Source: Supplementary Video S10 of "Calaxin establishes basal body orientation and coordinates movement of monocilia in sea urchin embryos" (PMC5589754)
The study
The authors use embryos of the sea urchin Hemicentrotus pulcherrimus, whose ectodermal cells bear single motile cilia (monocilia). They study how ciliary beating and the orientation of the structures at the ciliary base are regulated, including the role of calaxin, a calcium sensor associated with outer arm dynein.

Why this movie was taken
It belongs to a test of chemicals for effects on ciliary motility. A 12 h post-fertilization embryo is in artificial seawater with 100 µM GdCl3; Gd3+ blocks stretch-activated ion channels. The methods say 12 h recordings were made just after treatment. Video S9 is the companion 12 h embryo without stated Gd3+. Single-panel, label-free, greyscale phase contrast; no fluorescent marker. For ciliary recordings, embryos were held between slide and coverslip. The methods give a 200 frames per second camera and the movie plays at 0.15X speed, so frames are probably about 5 ms apart (inferred). No clock or scale bar is visible; embryo axis in this view is not stated.

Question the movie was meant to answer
How do the cilia of a 12 h embryo move, if at all, in the presence of Gd3+?

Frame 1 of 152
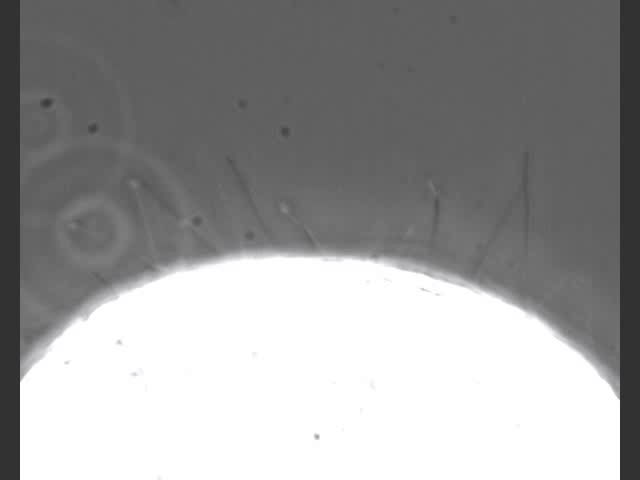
The ectoderm of this 12 h sea urchin embryo is a single sheet of cells, each of which normally carries one motile cilium. Inside each cilium, dynein arms walk along the doublet microtubules of the axoneme and slide them past one another; because the doublets are anchored at the basal body, the sliding becomes bending. Calaxin, bound to outer arm dynein, lets Ca2+ adjust that bending, and in older embryos coordinated beating drives swimming. Gd3+ blocks stretch-activated channels, one possible Ca2+ entry route, so the experiment asks whether motility at this stage depends on them, with the caveat that Gd3+ also blocks other Ca2+ channels.

The cilia are assembled and project well clear of the embryo's surface, seen in profile along its edge. They do not share one posture: several are nearly straight and lean at different angles, two appear to cross, and one has a kink near its tip. These could be different phases of unsynchronised beating, or fixed poses of stalled cilia; a single frame cannot separate them. The wide gaps between cilia probably reflect the thin focal plane, since those out of focus, or moving too fast, would be missed.

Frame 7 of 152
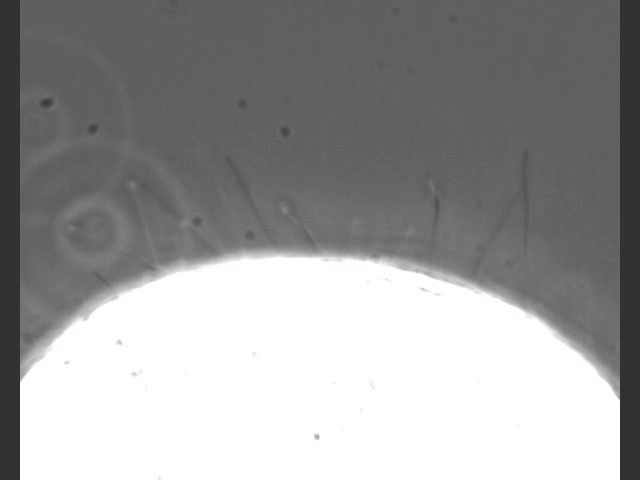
The cilia in focus are resting rather than beating. Over this interval, probably about 30 ms, each keeps its lean and shape: the crossed pair stays crossed, the kinked cilium keeps its kink, and no bend travels from base to tip. Actively beating cilia in later sea urchin embryos typically complete a cycle in roughly 50 to 100 ms, so one beating at that rate should have swung noticeably by now. This favours held poses over the phases of unsynchronised beating considered earlier, though a pause between beats remains possible. In a resting axoneme, dyneins on opposite sides are probably not switching on and off in alternation, so sliding does not build into a propagating bend.

The ectoderm between the short leaning cilium and the kinked one is not fully at rest. A faint, slanted streak, probably an out-of-focus cilium, swings its outer end toward the leaning cilium over about 15 to 20 ms and slows to a stop. A second faint patch moves the same way beside the kinked cilium. One short passage could still be a particle carried by flow, so beating in Gd3+ is only suggested here.

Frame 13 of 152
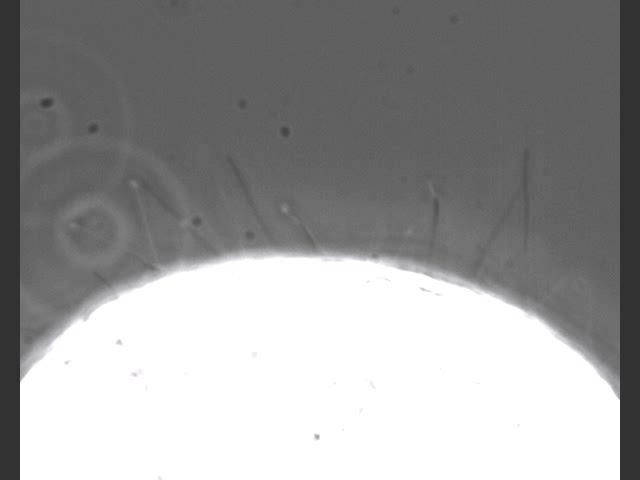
The clearly visible cilia are still at rest, and the stillness now spans probably about 60 ms from the start, roughly one whole beat for many actively beating cilia. The crossed pair, the long straight cilium and the kinked one keep their shapes, with at most a slight sway and no travelling bend. This makes chance sampling of a normal beat unlikely, though a longer pause remains possible. The dyneins may be inactive, or active but balanced across the axoneme; the held shapes cannot tell these apart.

The stillness is probably not shared by every cilium. Between the short leaning cilium and the kinked one, the faint tip that had swung toward the leaning cilium turns back, covers roughly a quarter of an in-focus cilium's length toward the kinked cilium in about 20 ms, and fades. A thin streak reaches from it toward the surface for a moment. Going out and back along one path fits a beating, out-of-focus cilium better than a drifting particle, but one cycle does not establish a rhythm under Gd3+.

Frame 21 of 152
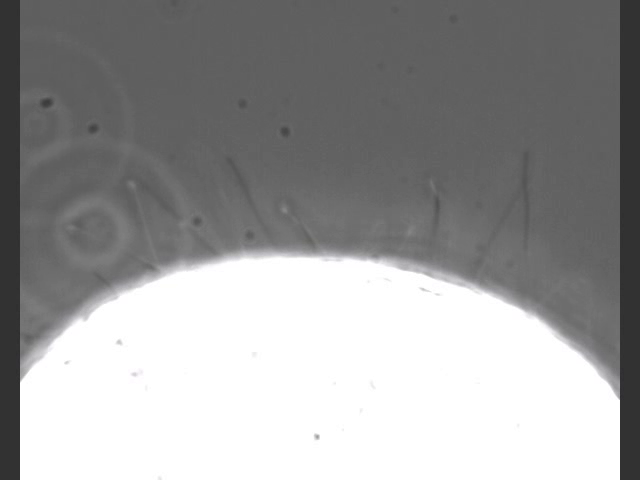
The cilia in focus remain at rest, now for probably about 100 ms from the start, long enough for at least one whole cycle of a typical active beat. The crossed pair, the long leaning cilium and the kinked one all keep their poses. The small shifts at some tips do not grow into a stroke or travel along the shaft, so passive flexing in the surrounding water would explain them. Several neighbouring cilia resting together for this long makes a coincidental brief pause in each less likely, though embryo-wide pauses of beating remain possible.

The probable out-of-focus beater stays unseen for most of this interval, then returns in the last two frames as a slanted streak between the short leaning cilium and the kinked one. A separate spot beside the kinked cilium holds its position throughout, with a faint line running from it to the surface, so it is probably the tip of another cilium, out of focus and at rest. As the beater returns, a second moving patch brightens over that spot. Whether Gd3+ holds the focused cilia still, or they would rest anyway at this age, remains open.

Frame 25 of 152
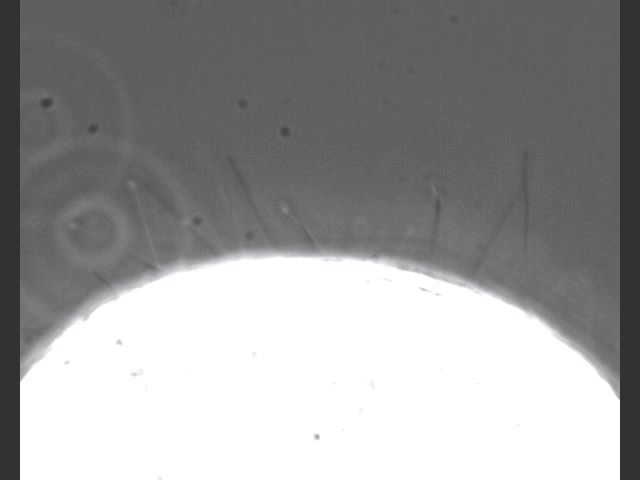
The out-of-focus cilium between the short leaning cilium and the stationary spot probably makes another stroke, even though the cilia in focus stay at rest. Its faint tip shifts toward the leaning cilium over probably 15 to 20 ms, covering roughly an eighth of an in-focus cilium's length before slowing almost to a stop. That is too fast for diffusion. A ciliary tip would explain it, as would a particle carried by local flow, which could itself come from cilia beating out of view.

The same stroke, in the same direction and slowing at the same place, was made probably about 90 ms earlier, and a return swing came between the two. Repetition along one path favours a beat. A second patch, overlapping the stationary spot, also fades while shifting slightly toward the beater, so a second cilium may be moving here. If so, Gd3+ has not silenced every axoneme, and neighbouring cells' cilia differ in activity.

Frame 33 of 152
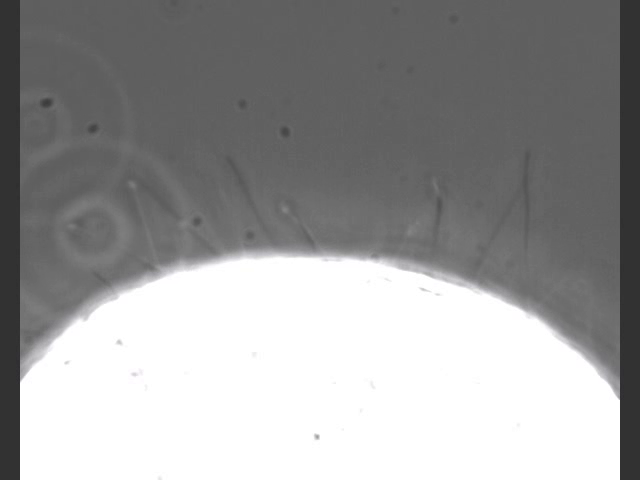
The cilia in focus still rest, now for probably about 160 ms from the start, longer than one or two cycles of a typical active beat. The kinked cilium and the upright member of the crossed pair lean very slightly the same way without changing shape. This small shared sway fits passive bending by gentle flow better than dynein-driven strokes, which would send a bend along each shaft.

The out-of-focus cilium between the short leaning cilium and the kinked one probably makes its return swing. Its tip turns and moves back toward the kinked cilium, and one or two frames later it is a thin upright streak reaching toward the surface, as expected for a shaft and not for a free particle; it is lost within probably 15 to 20 ms.

The stationary spot beside the kinked cilium then appears to brighten and lengthen. A second faint patch, moving outward and toward the kinked cilium across the spot, would explain this better than a change in the spot itself. It could be a second out-of-focus cilium, but no shaft links it to the surface.

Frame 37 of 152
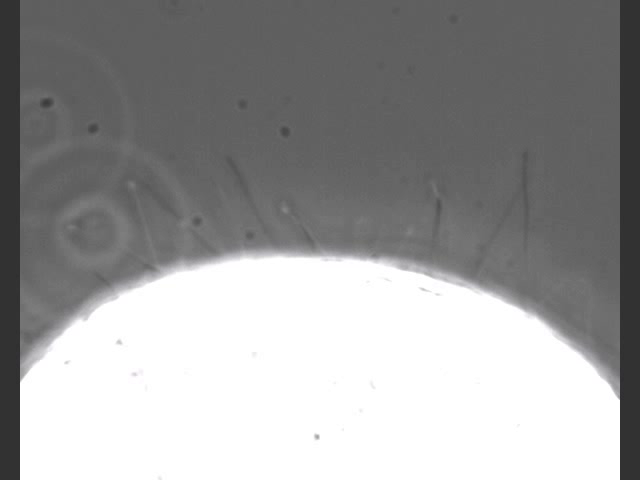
An out-of-focus cilium is now very probably beating, while the cilia in focus stay at rest for probably about 180 ms from the start. It reappears between the stationary spot and the short leaning cilium as a slanted shaft, and its tip moves toward the leaning cilium, slowing near where the earlier strokes ended. The last such stroke ended probably about 60 ms earlier. A free particle would not be expected to retrace a path this fast or to look like a shaft.

The second patch over the stationary spot fades while shifting away from the kinked cilium. Both moving patches are visible at once, so the second may belong to another active cilium.

The interval fits a typical ciliary cycle. If this is a beat, some axonemes still alternate dynein activity under Gd3+ while neighbours rest, so stretch-activated channels would not be strictly required for every beat.

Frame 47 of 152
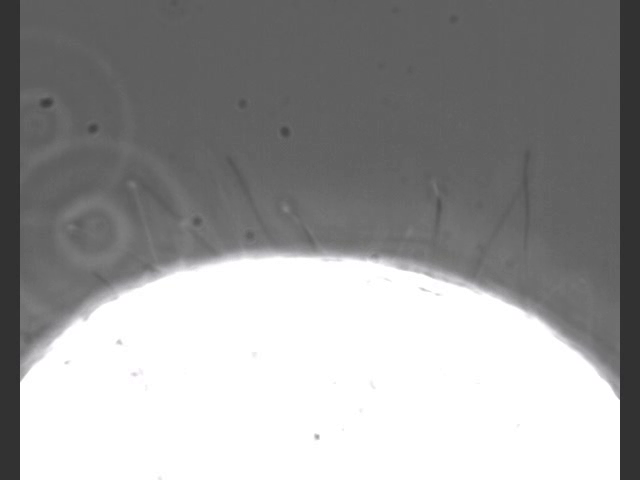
The cilia in focus still hold their resting poses, now for probably about 230 ms from the start. The upright member of the crossed pair tilts slightly away from the kinked cilium near its tip, but no bend travels along its shaft and the kinked cilium barely moves. That is too little to count as a stroke; passive flexing would explain it.

The out-of-focus cilium between the short leaning cilium and the kinked one makes its return swing: its tip drifts toward the kinked cilium, becomes a thin upright streak reaching toward the surface, and fades within probably 15 to 25 ms. It then cannot be followed for roughly 20 to 25 ms. The upright streak has now followed more than one turn, which makes a shaft anchored in an ectodermal cell more likely than a particle rocked by flow. The stationary spot persists after the beater vanishes, supporting two separate objects.

In the last frame a second patch lights up low beside the kinked cilium, well apart from the beater's path. Active dynein-driven beating under Gd3+ is therefore probable at one site and possible at another.

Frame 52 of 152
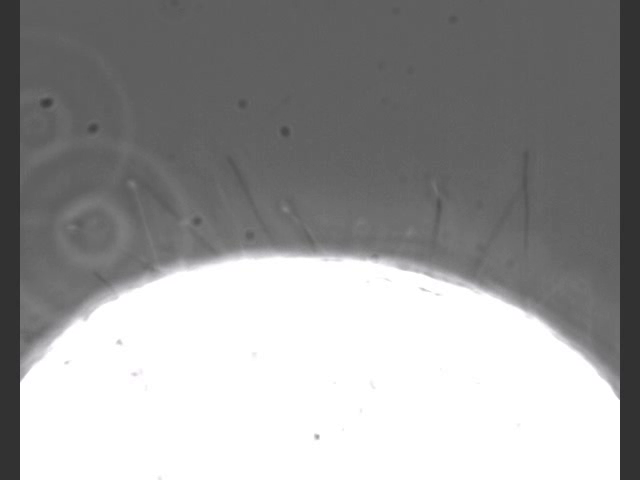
One out-of-focus cilium is now very probably beating repeatedly, while the cilia in focus rest, now for probably about 255 ms from the start. Its slanted shaft reappears on the leaning cilium's side of the stationary spot and its tip travels toward the short leaning cilium, quickly at first and then more slowly, over probably about 15 to 20 ms. This is the fourth such stroke, each following the last by roughly 65 to 90 ms. A return along one path, with slowing near its end, fits a ciliary tip approaching a stroke reversal; drifting debris would not repeat this way. Such repetition would require dyneins on opposite sides of that axoneme to keep alternating, so Gd3+ has probably not disabled the bending machinery everywhere.

A second patch moves at the same time, from low beside the kinked cilium toward the beater. It is seen alongside the first, so it is probably a second out-of-focus cilium, though its shaft is unclear.

The upright crossed cilium's tip sways slightly back without a travelling bend, consistent with passive flexing.

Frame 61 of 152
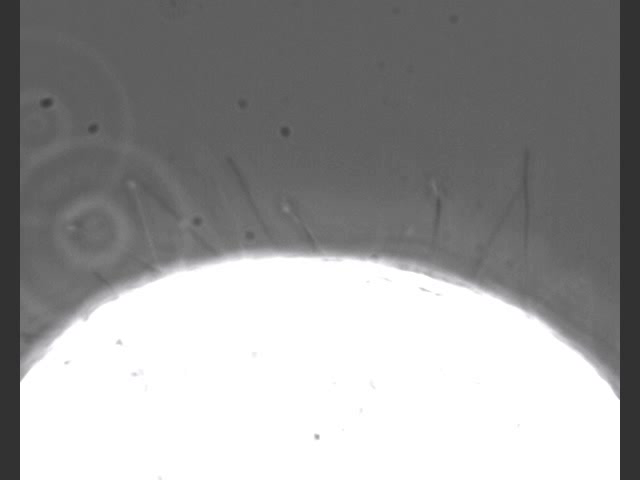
The out-of-focus cilium completes another turn between strokes, while the cilia in focus keep resting, now for probably about 300 ms from the start. Its tip lingers near the end of its path toward the short leaning cilium, turns back toward the kinked one as an upright streak, and is lost within probably about 20 to 25 ms, with no clear reappearance by the end of this interval. This repeats the earlier reversal and disappearance, strengthening the case for an axoneme whose opposing dyneins alternate under Gd3+. The return may be hard to see because the tip leaves the focal plane, so the two strokes cannot be compared.

Late in the interval a second patch brightens close to the surface between the stationary spot and the base of the kinked cilium. The first beater is unseen at this point, so the patch could be another cilium bent low over the ectoderm, or a particle.

The stationary spot remains in place, and the focused cilia show no travelling bend.

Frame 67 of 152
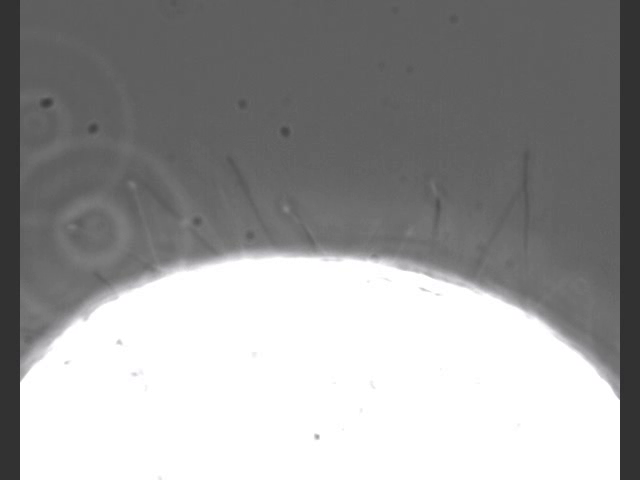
A second site of movement now stands out beside the kinked cilium. A patch lying low over the ectoderm travels past the base of the kinked cilium, toward the crossed pair, and rises away from the surface over probably about 20 to 25 ms. It is too fast for diffusion, and similar patches have moved here before, so it is probably another out-of-focus cilium bending close to the surface and then straightening, though a particle in local flow is not excluded.

The first beater stays unseen for most of the interval and starts its next stroke only in the last frame or two, as a faint slanted shaft between the stationary spot and the short leaning cilium. Its unseen phase is therefore longer than in recent cycles, so its rhythm is uneven and not clock-like.

The cilia in focus stay at rest, now for probably about 330 ms. The crossed pair, the long leaning cilium and the kinked one keep their shapes, so each axoneme is still holding a pose rather than cycling its dyneins. A faint line joins the stationary spot to the surface, as expected for a resting, out-of-focus cilium.

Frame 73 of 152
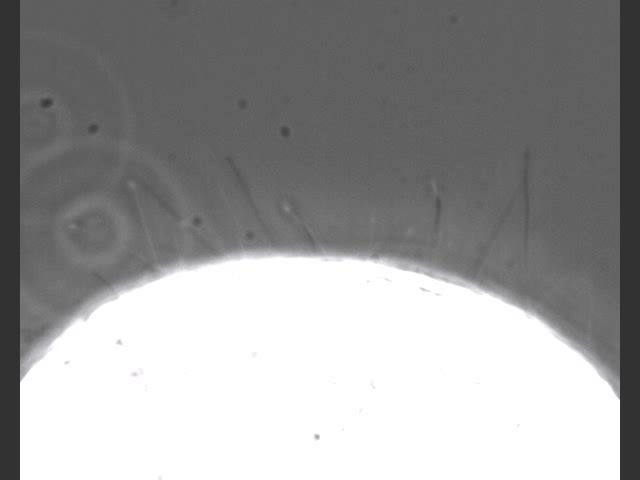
The out-of-focus cilium between the short leaning cilium and the kinked one is still beating. Its faint tip creeps toward the leaning cilium, slows, stops for about one or two frames, then turns back toward the kinked one, all within probably about 30 ms. After the turn, a thin upright streak again joins the tip to the embryo's surface, which favours a cilium over a particle rocked by flow.

The turn comes probably about 90 ms after the previous one, longer than the 60 to 75 ms gaps just before, so the cycle length varies. Slowing into a turn is expected when dynein activity switches to the opposite side of an axoneme. At least this one axoneme therefore very probably still cycles under Gd3+.

The patch near the kinked cilium blurs, then sharpens again at that cilium's base in the last frame or two, while the beater's streak is still in view, so two separate objects are moving.

The cilia in focus hold their poses, now for probably about 360 ms from the start, so activity appears to differ between cells on the same embryo.

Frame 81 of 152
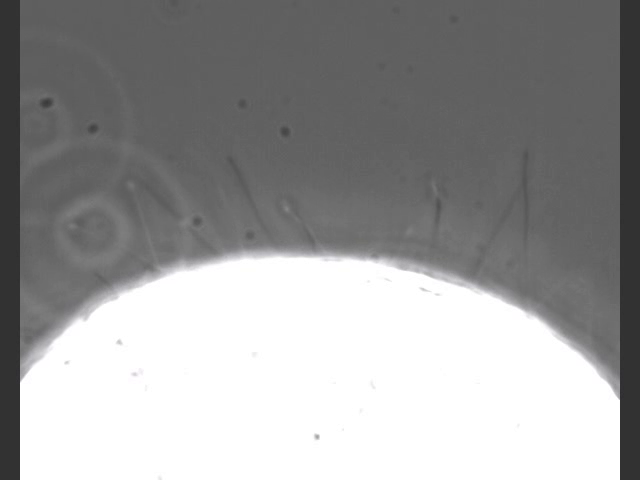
The out-of-focus cilium probably completes its swing toward the kinked cilium and passes into the part of its beat that cannot be seen, while the cilia in focus stay at rest, now for probably about 400 ms from the start. Its thin upright streak shifts slightly toward the kinked cilium, becomes fainter, and is lost within probably 10 to 15 ms. It does not clearly return during the remaining 25 ms or so. Similar gaps followed earlier turns, so this absence need not mean that the axoneme has stopped.

The second patch sits at the base of the kinked cilium, on the side facing the crossed pair, already bright while the streak is still visible, so it is not the same cilium further along its stroke. It holds nearly still for probably about 20 ms, then moves outward along the kinked cilium and fades. A cilium pausing in a bent position before straightening would look like this, but its shaft cannot be traced.

The stationary spot stays in place, and the crossed and kinked cilia show no travelling bend, so their axonemes are still not producing a visible beat.

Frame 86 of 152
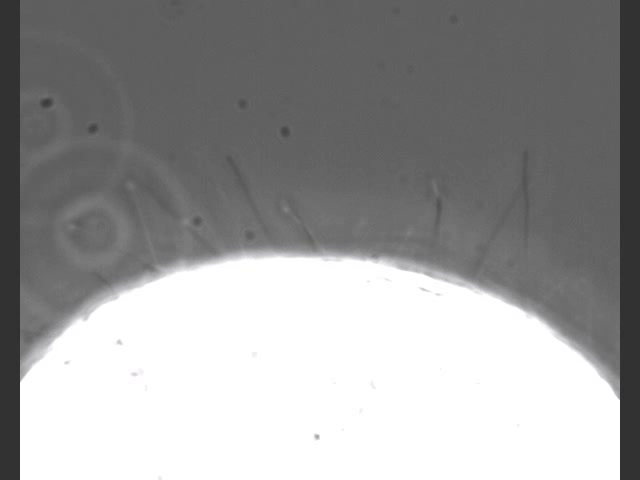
The out-of-focus cilium starts another stroke toward the short leaning cilium. It is absent for about the first frame, then reappears as a faint slanted shaft on the leaning cilium's side of the stationary spot. Its tip moves steadily toward the leaning cilium and is still moving, or only beginning to slow, at the end of the interval. The earlier strokes ran in the same direction, and this one comes probably about 80 ms after the last.

The unseen phase in the previous interval was therefore part of the cycle rather than an arrest. With gaps between strokes ranging from about 65 to 90 ms so far, this axoneme beats roughly 13 times per second under Gd3+, with some variation. Dyneins on its opposing sides would still be switching in turn, without an obvious need for Gd3+-sensitive channels on each beat.

The stationary spot stays put beside the moving tip, confirming two objects. The patch by the kinked cilium has faded to a faint haze nearer the spot. The kinked and crossed cilia still rest, now for probably about 425 ms.

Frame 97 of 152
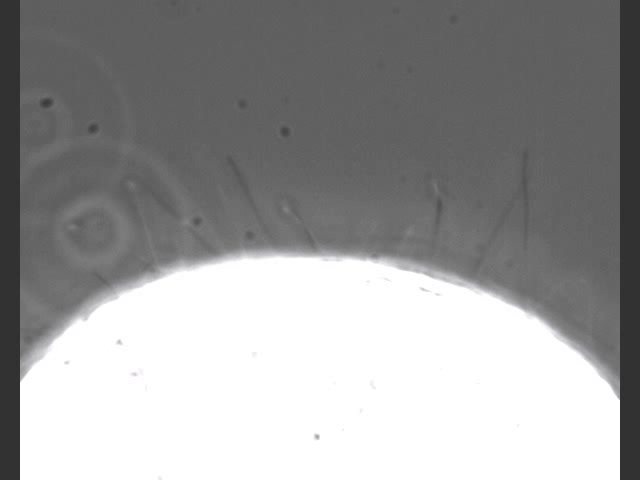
The out-of-focus cilium completes most of a beat cycle here. Its tip finishes turning near the short leaning cilium during the first 5 to 10 ms, then swings back toward the kinked cilium as a thin upright streak, fading within probably 15 to 20 ms. After an unseen phase of roughly 20 to 25 ms, a faint slanted patch reappears on the leaning cilium's side of the stationary spot, where earlier strokes toward that cilium began.

The same order has followed the earlier turns, so this is very probably a real shaft rather than a rocking particle. The shaft is slanted as each stroke toward the leaning cilium begins and upright on the way back, which could reflect an asymmetric beat, with different dyneins driving each half, or simply a change of depth. A fainter second patch drifts toward the kinked cilium and fades without a clear stroke.

The kinked and crossed cilia hold their poses for probably about 480 ms, roughly six of their neighbour's cycles. Exposure to Gd3+ alone therefore does not explain the difference between them; each cell's cilium probably differs in its activity state.

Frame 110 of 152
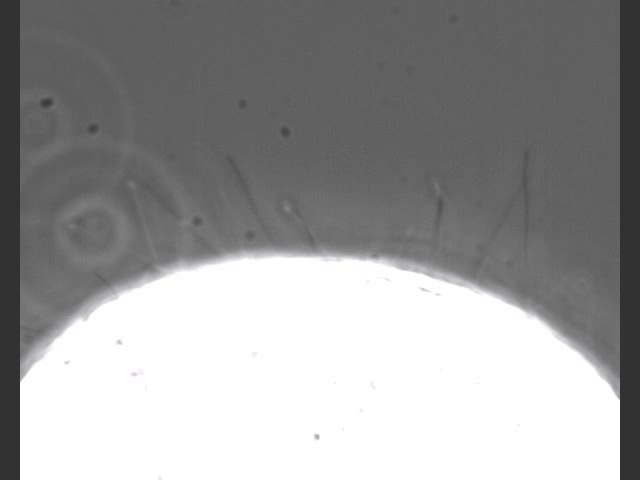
The out-of-focus cilium runs through another beat turn. Its faint tip moves toward the short leaning cilium, slows over the first 15 ms or so, then turns back. Just after the turn, a thin upright streak reaches down toward the surface, displaced toward the kinked cilium, and is lost within probably 15 ms. The turn follows the last by probably about 65 ms, shorter than the gap before it.

The same order of slanted approach, turn and upright return has recurred, so the difference between strokes is probably a repeatable part of this cilium's path. That path may be three-dimensional, carrying the shaft out of focus for part of each cycle. The next stroke has not clearly begun by the end of this interval, but the second patch brightens again low beside the base of the kinked cilium.

The kinked and crossed cilia still hold their shapes, now for probably about 545 ms or seven neighbouring cycles. Any flow from that beating has not triggered a visible beat in them, though whether mechanical coupling normally does so at this age is unknown here.

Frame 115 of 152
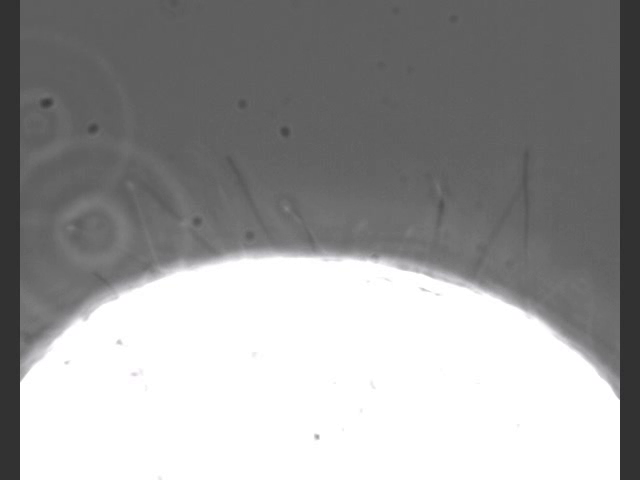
Two sites of movement are active at once beside the resting cilia. Low at the base of the kinked cilium, the second patch brightens strongly and shifts outward along that cilium over probably about 20 ms, much as it did before, so another out-of-focus cilium probably straightens here after bending close to the surface.

The first out-of-focus cilium begins its next stroke. Its tip stays faint or unseen for roughly the first 5 to 10 ms, then reappears between the stationary spot and the short leaning cilium and moves toward the leaning cilium, reaching by the end about where earlier strokes slowed. The last comparable reappearance was probably about 75 to 80 ms ago, so the rhythm is best read as roughly 13 beats per second. The unseen phase again ends in a stroke in the same direction, as expected if this axoneme's dyneins keep switching sides under Gd3+.

The crossed and kinked cilia still hold their poses, now for probably about 570 ms, with no bend travelling along them, so the difference in activity between neighbouring cells persists.

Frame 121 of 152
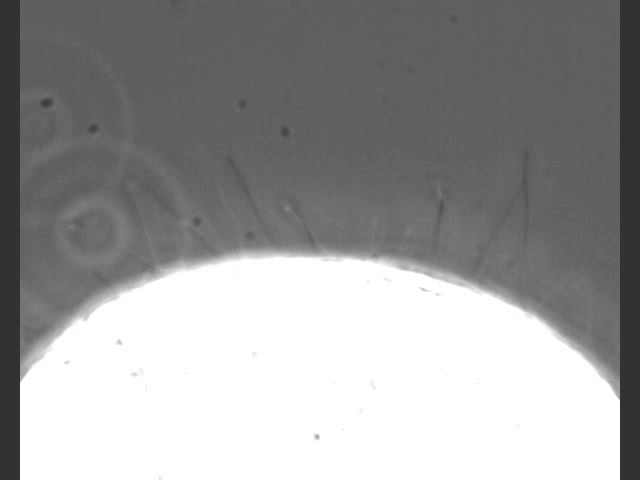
The out-of-focus cilium passes through another turn and starts its return stroke. Its tip slows to a near stop on the short leaning cilium's side for about 15 ms, then moves back toward the kinked cilium in larger steps over the next 10 ms or so. As it speeds up, the thin upright streak reappears and reaches down almost to the embryo's surface in the last two frames, as expected for a shaft anchored in an ectodermal cell and not for a free particle.

This turn comes probably about 85 ms after the last, against about 65 ms for the gap before it. The same sequence has now followed several turns, so this axoneme's dyneins very probably still switch sides under Gd3+, at roughly 13 beats per second on average but with clear variation between cycles.

The second patch beside the kinked cilium fades as it shifts away from that cilium.

The kinked and crossed cilia remain at rest, now for probably about 600 ms.

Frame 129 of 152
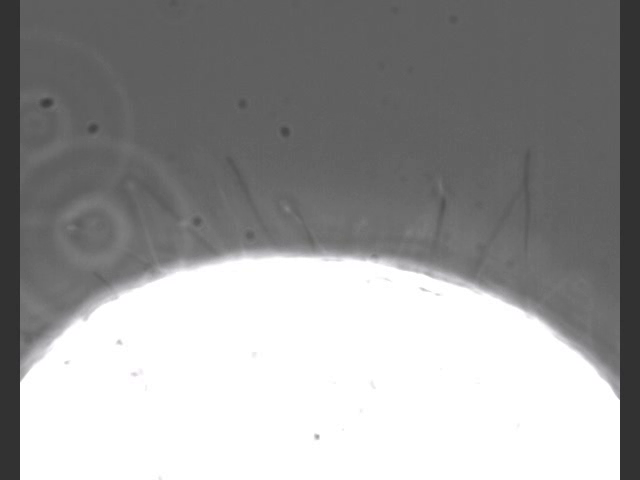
The out-of-focus cilium finishes its return stroke, passes through its unseen phase and begins the next stroke. Its upright streak is lost within probably 5 to 10 ms, and little can be followed along its path for the next 20 ms or so. A faint slanted patch then reappears and moves toward the short leaning cilium over the last three frames. This reappearance follows the last by probably about 70 ms, so dynein switching still recurs under Gd3+, but not on a strict clock.

During the same frames the stationary spot seems to broaden. The added part moves from the spot toward the kinked cilium while the beater moves the opposite way, so it is the second moving patch, probably another out-of-focus cilium, passing the resting one. The two do not simply move together.

The kinked and upright crossed cilia sway very slightly together without bending, consistent with passive flexing, and remain at rest for probably about 640 ms.

